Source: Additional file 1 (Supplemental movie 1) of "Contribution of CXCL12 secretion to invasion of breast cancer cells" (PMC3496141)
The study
The authors compare mammary tumours in transgenic mice expressing different forms of the receptor Neu (HER2/ErbB2) from the MMTV promoter, and ask how tumour cells behave in their natural surroundings and what part the chemokine CXCL12 plays.

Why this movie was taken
It shows the Neu-NDL strain (activated Neu with a small extracellular deletion), the comparison strain for the Neu-YB and Neu-YD mutants. The primary tumour of a living, anaesthetised mouse was exposed by skin flap surgery and imaged by multiphoton microscopy (880 nm, 25x objective, 2.3x zoom). Cyan is CFP, expressed through a mammary gland-specific MMTV promoter system; the faint purple signal and dark areas are not explained. Single panel, 15 frames, stacks every 2 min over about 30 min; whether frames are single planes or projections is not stated. White arrowheads are the authors' marks for areas of interest. Scale bar 25 µm.

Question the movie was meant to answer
Do the tumour cells in this strain change shape or position during imaging and, if so, which cells and how much?

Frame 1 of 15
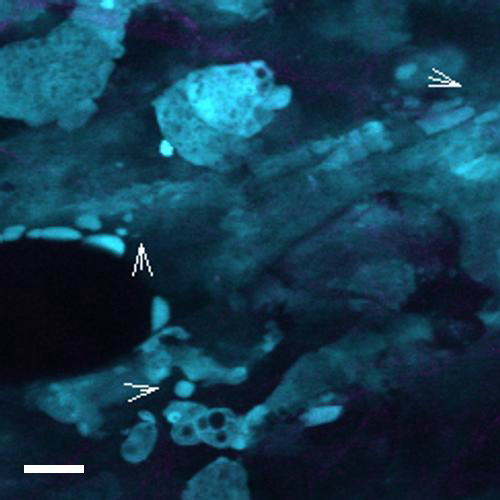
This is a living mammary tumour driven by Neu-NDL, a receptor whose small extracellular deletion keeps it active. In other work, such deletions favour receptor dimerisation through unpaired cysteines (PMC6678616), feeding Ras-MAPK and PI3K signalling. Tumour cells grow among stroma, fat and vessels, and a cell that moves must remodel actin, loosen contacts with its neighbours and grip the matrix. CXCL12 acting through CXCR4 can guide that movement; in rat mammary tumours, extra CXCR4 made more cells motile in vivo (PMC3326570). The movie asks which cells move within 30 minutes.

CFP from the mammary promoter system marks the epithelial-derived cells, which are organised very differently across this field. Some form compact masses about 50 µm across, with fine dark inclusions that are too small to be nuclei and are possibly vesicles or lipid. Others lie flattened along a smooth, unlabelled space about 60 µm high, perhaps an adipocyte, a lumen or a vessel. Below it are irregular, elongated cells, a rounded body about 7–8 µm wide and vacuolated cells whose round voids may be lipid droplets. Dimmer, elongated profiles run in parallel, suggesting alignment along stroma.

The arrowheads avoid the large masses. One marks the rounded body and another a dim speck at the end of the flattened cells; either could be a motile cell, a protrusion, a fragment or a dying cell. The third points beyond the parallel profiles to dim tissue where no CFP-rich cell stands out. One time point cannot show movement.

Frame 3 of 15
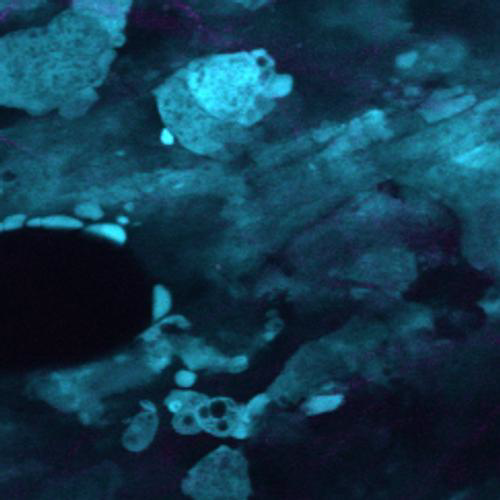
The tumour cells mostly hold their places and shapes over these four minutes, and the tissue moves as a single body. Masses, space-lining cells and vacuolated cells have all shifted by about 5 µm in the same direction, so this displacement is not migration. Slow settling of the exposed flap or residual breathing probably carries them.

Against that shared movement, the marked rounded body keeps its gap from the irregular cell above it and the vacuolated cells below, to within about a micron. The cells flattened along the unlabelled space neither slide along it nor round up, and the vacuolated cells keep their voids in the same arrangement, as stable lipid or vacuoles would. The small, intensely CFP-positive body beside the compact mass looks slightly more tapered, but a small focus change could do that.

In other mammary tumours, fast amoeboid cells can travel several microns per minute. No cell visibly does so here, though slower crawling could still be hidden.

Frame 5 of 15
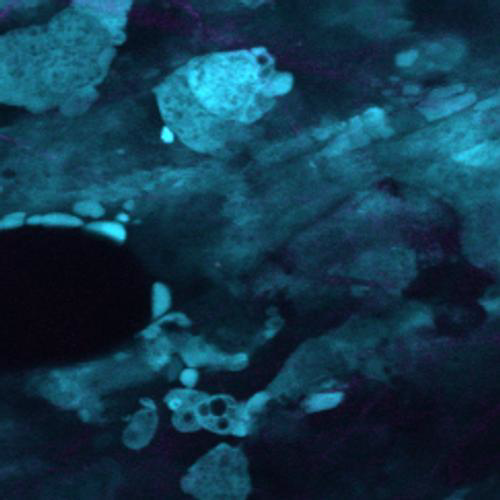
The marked rounded body is the first structure here to change independently of its surroundings, though only slightly. It goes from a flattened oval to a rounder, slightly taller profile and shifts about 1–1.5 µm along the gap, while the vacuolated cells beneath keep their form and arrangement. A dim profile also becomes visible beside it, against the irregular cell. A crawling cell redistributing its cortical actomyosin could do this, but so could a loose cell or fragment rolling, or a neighbouring part entering the focal plane. The change is too small and recent to call migration.

The rest of the tumour stays in place. Midway, the compact mass and the strands beside it drop about 4 µm while the lower cells barely move, then return. That rebound suggests a brief tissue movement, perhaps breathing, rather than slow settling alone. The mass's CFP brightens and fades with it, so this is probably a focus change rather than altered expression. The cells along the unlabelled space remain anchored.

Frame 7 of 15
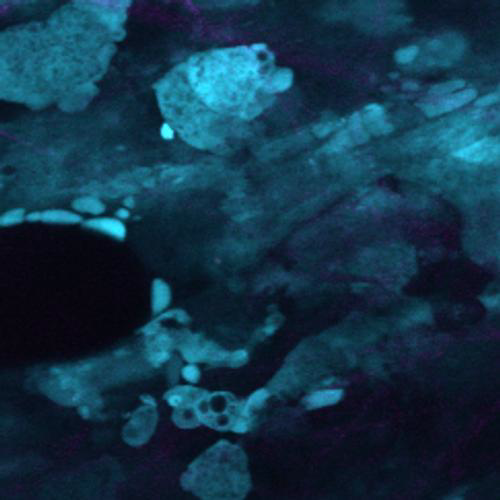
The dim CFP-positive profile beside the marked rounded body is now the most active structure. It lengthens steadily from about 9 to 13 µm until its lower end reaches the vacuolated cells, advancing nearly 1 µm per minute, and it becomes slightly more intense. A cell extending an actin-driven protrusion into the gap could do this, although more of an existing cell tilting into focus could look the same.

The rounded body stays smooth and round, with no visible protrusion, and gives way only slowly: its centre moves about another 0.6 µm away from the dim profile relative to the vacuolated cells. The earlier sideways shift has therefore continued at a lower rate rather than reversed, which weakens simple jitter as the cause. The two keep their boundary pressed together as the body shifts, so the lengthening neighbour may be nudging it passively; cortical contraction of the body itself remains possible.

Elsewhere the tumour rises together by 1–2 µm, as tissue drift would carry it. The compact masses, the vacuoles and most cells along the unlabelled space keep their arrangement, so any activity remains confined to a few loosely attached cells.

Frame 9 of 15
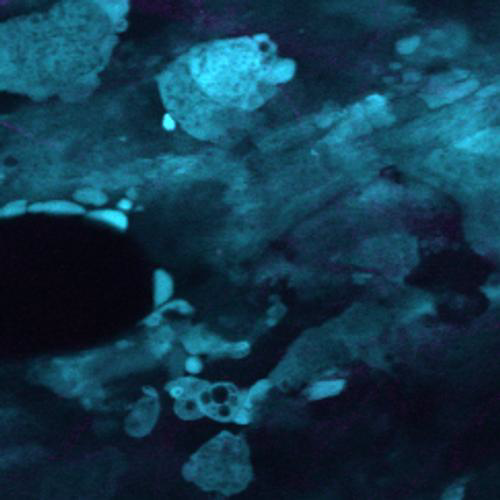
The dim profile has filled the gap beside the rounded body and now holds its ground. It keeps its intensity, its lower end stays against the vacuolated cells, and it widens by a micron or so on the side facing the body. This could be a protrusion or cell settling into the space, but the same edge would appear if a neighbouring cell slid into the imaged depth.

The rounded body yields to it only slightly. Its flank facing the dim profile retreats about half a micron while its far flank barely moves, so its centre shifts only about 0.3 µm relative to the vacuolated cells. It shows no protrusion and resembles a compressed or nudged cell more than one crawling persistently.

The irregular cell keeps its shape. Its arched upper process and blunt extension are unchanged, and the faint beaded strand still reaches its tip, dimming a little along its length, so there is no sign of retraction.

The whole tissue rises another 4 µm or so, carrying the masses and vacuoles in their same arrangement, again as passive drift. Most of these Neu-NDL cells remain in place.

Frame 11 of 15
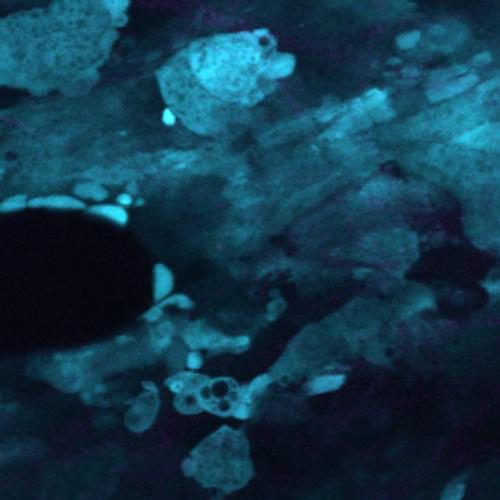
A CFP-positive profile now emerges among the distant strands, just where one arrowhead pointed. It is only a tiny tip midway through these four minutes, then becomes an oval body about 13 µm long two minutes later. A cell or lobe pushing up from another depth could appear this fast, as could a fold of tissue tilting into focus; new CFP synthesis could not. The parallel profiles beside it keep their outlines, so the change is local.

The speck just outside the cells that line the unlabelled space also strengthens, although it is still only about 4 µm long. The lower mass shows a small ring-shaped lobe more clearly, perhaps a vesicle or bleb.

The marked rounded body narrows by a further 0.7 µm, from about 6.7 to 6.0 µm, and lengthens slightly. Nearly all of this comes from retreat of the flank facing the dim profile, which stays flush against it and widens by the same small amount. Compression by that neighbour could explain this, as could the body turning. The irregular cell keeps its blunt extension and arched process, so it is not retracting.

The whole tissue drifts another 2 µm, and the space-lining cells and lipid-like voids ride along unchanged. Most of these Neu-NDL cells remain in place.

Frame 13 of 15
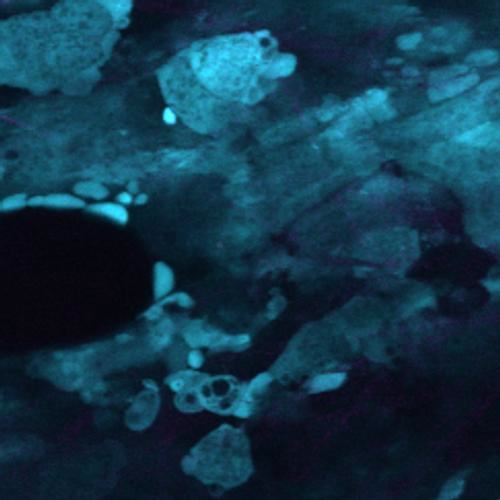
Both emerging bodies keep growing while the large tumour structures stay put. The small CFP-positive body just outside the space-lining cells lengthens from about 4 to 5.6 µm and doubles in visible area, while its more CFP-intense neighbour keeps its place and size. The oval body among the distant strands lengthens from about 13 to 15 µm. Cells or blebs pushing into the imaged depth could do this at both places, and the authors' arrowheads point to both. A gradual change in depth could contribute, but the unchanged neighbour and the persistent inclusion pattern in the compact mass argue against a large, uniform one.

In a vacuolated cell, the lower void gains a dim side extension in the second half of the interval, while the largest void is unchanged. Two lipid droplets or vacuoles coming together, or a second one entering focus, could give this outline.

The marked rounded body keeps its narrower width and moves less than about half a micron relative to the vacuolated cells. The irregular cell keeps its blunt extension and arched process. Shared tissue drift has slowed to less than about 1 µm, so sustained crawling should now be easier to see, yet none appears.

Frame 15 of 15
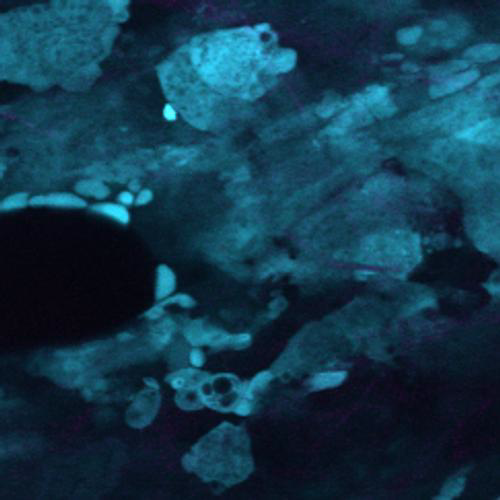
The small CFP-positive body outside the space-lining cells is the clearest change as the recording ends. It lengthens from about 5.6 to 8 µm, nearly doubles in visible area and extends outward from its neighbour, which enlarges only slightly. A cell or protrusion pushing outward, or swelling, could do this. The oval body among the distant strands now runs past the edge of the field, so its full length is unknown.

In the last two minutes, a granular, polygonal cell beside a distant dark area becomes over half as bright again. Tissue at its level across the field drops back by about 1–2 µm in the same moment, while the masses and vacuolated cells do not. A brief tissue movement, perhaps breathing, therefore probably shifted its depth; new CFP synthesis would be too slow. Such a sudden movement cannot explain the small body's steady growth, which began earlier, although slower depth drift or outward movement still could.

The compact masses otherwise keep their arrangement, and the marked rounded body rides with the vacuolated cells to within about half a micron while narrowing slightly further. Over about 28 minutes, the local changes are confined to small bodies and the gaps beside them, and no cell visibly crawls away. This movie does not test whether CXCL12 is limiting.

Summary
In this model, active Neu drives growth and MMTV-directed CFP marks the mammary epithelial cells. In other work, movement needs actomyosin contraction, looser junctions and matrix grip, and CXCL12 can guide it. Here, most CFP-positive cells stayed locked in their arrangement: compact masses, vacuolated cells and cells flattened along an unlabelled space travelled about 15 µm together, fastest before 20 min, as passive tissue drift. Brief tissue movements, probably breathing, interrupted this.

Against that drift, a dim profile appeared beside the marked rounded body at about 6 min, reached the vacuolated cells by about 12–14 min, then widened. Meanwhile the body's flank facing it retreated about 4 µm and its far flank moved about 2 µm. The body therefore shifted about 3 µm along the gap, mostly by 16 min, and narrowed gradually from 7–8 to about 5.5 µm. Two other profiles grew late: one beside the space-lining cells, from a 4 µm speck to about 8 µm, and an oval one among distant strands, absent at 16 min, about 13 µm long at 20 min and cut by the field edge near 16 µm by 26 min. Cells entering the imaged plane, protrusion and changing depth remain possible for both.

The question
Partly answered. Most cells neither migrate nor clearly change shape. The exceptions lie at the three arrowheads. The rounded body shifts about 3 µm and narrows as the dim profile fills the gap beside it (frames 3, 5, 9 and 15). The body beside the space-lining cells enlarges (frames 11 and 15), and the oval profile appears where nothing stood out at frame 9 (frames 11 and 15).

Once drift is subtracted, the two late bodies sit where the authors' arrowheads point. The main mass keeps its fine inclusion pattern while they grow, so real cell or lobe movement is plausible. It is still unproven: distant strands changed texture gradually, and whether frames are planes or projections is unknown. I saw no sustained crawling, and CXCL12 was not tested.

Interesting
1. Two CFP-positive profiles enlarge within about 12 minutes while the space-lining cells barely change. They could be cells or protrusions moving up or down through the tissue. Confidence is low to moderate. Tracking whole cells in the original stacks, registered to collagen second-harmonic signal, would separate this from depth drift.

2. The dim profile and the rounded body keep a shared edge as one widens and the other narrows. One cell may be pressing on the other, though a slanted contact sampled at a changing depth would look similar. Confidence is low to moderate. A membrane label and finely spaced stacks would show whether the contact itself moves.

3. Tumour cells lie flattened along a smooth, unlabelled space about 60 µm high and stay attached throughout. They may be pressed against an adipocyte or line a duct or vessel. The stable contact is clear, but the identity is uncertain. A lipid dye, injected dextran and staining for perilipin, CD31 and keratins would distinguish these.

4. In a vacuolated cell, the lower void gains a dim side extension between frames 11 and 13 and keeps it. Lipid droplets or vacuoles may be merging, though a small depth change could look the same. Confidence is low. Finely spaced stacks with a neutral-lipid dye and an endolysosomal marker would test this.

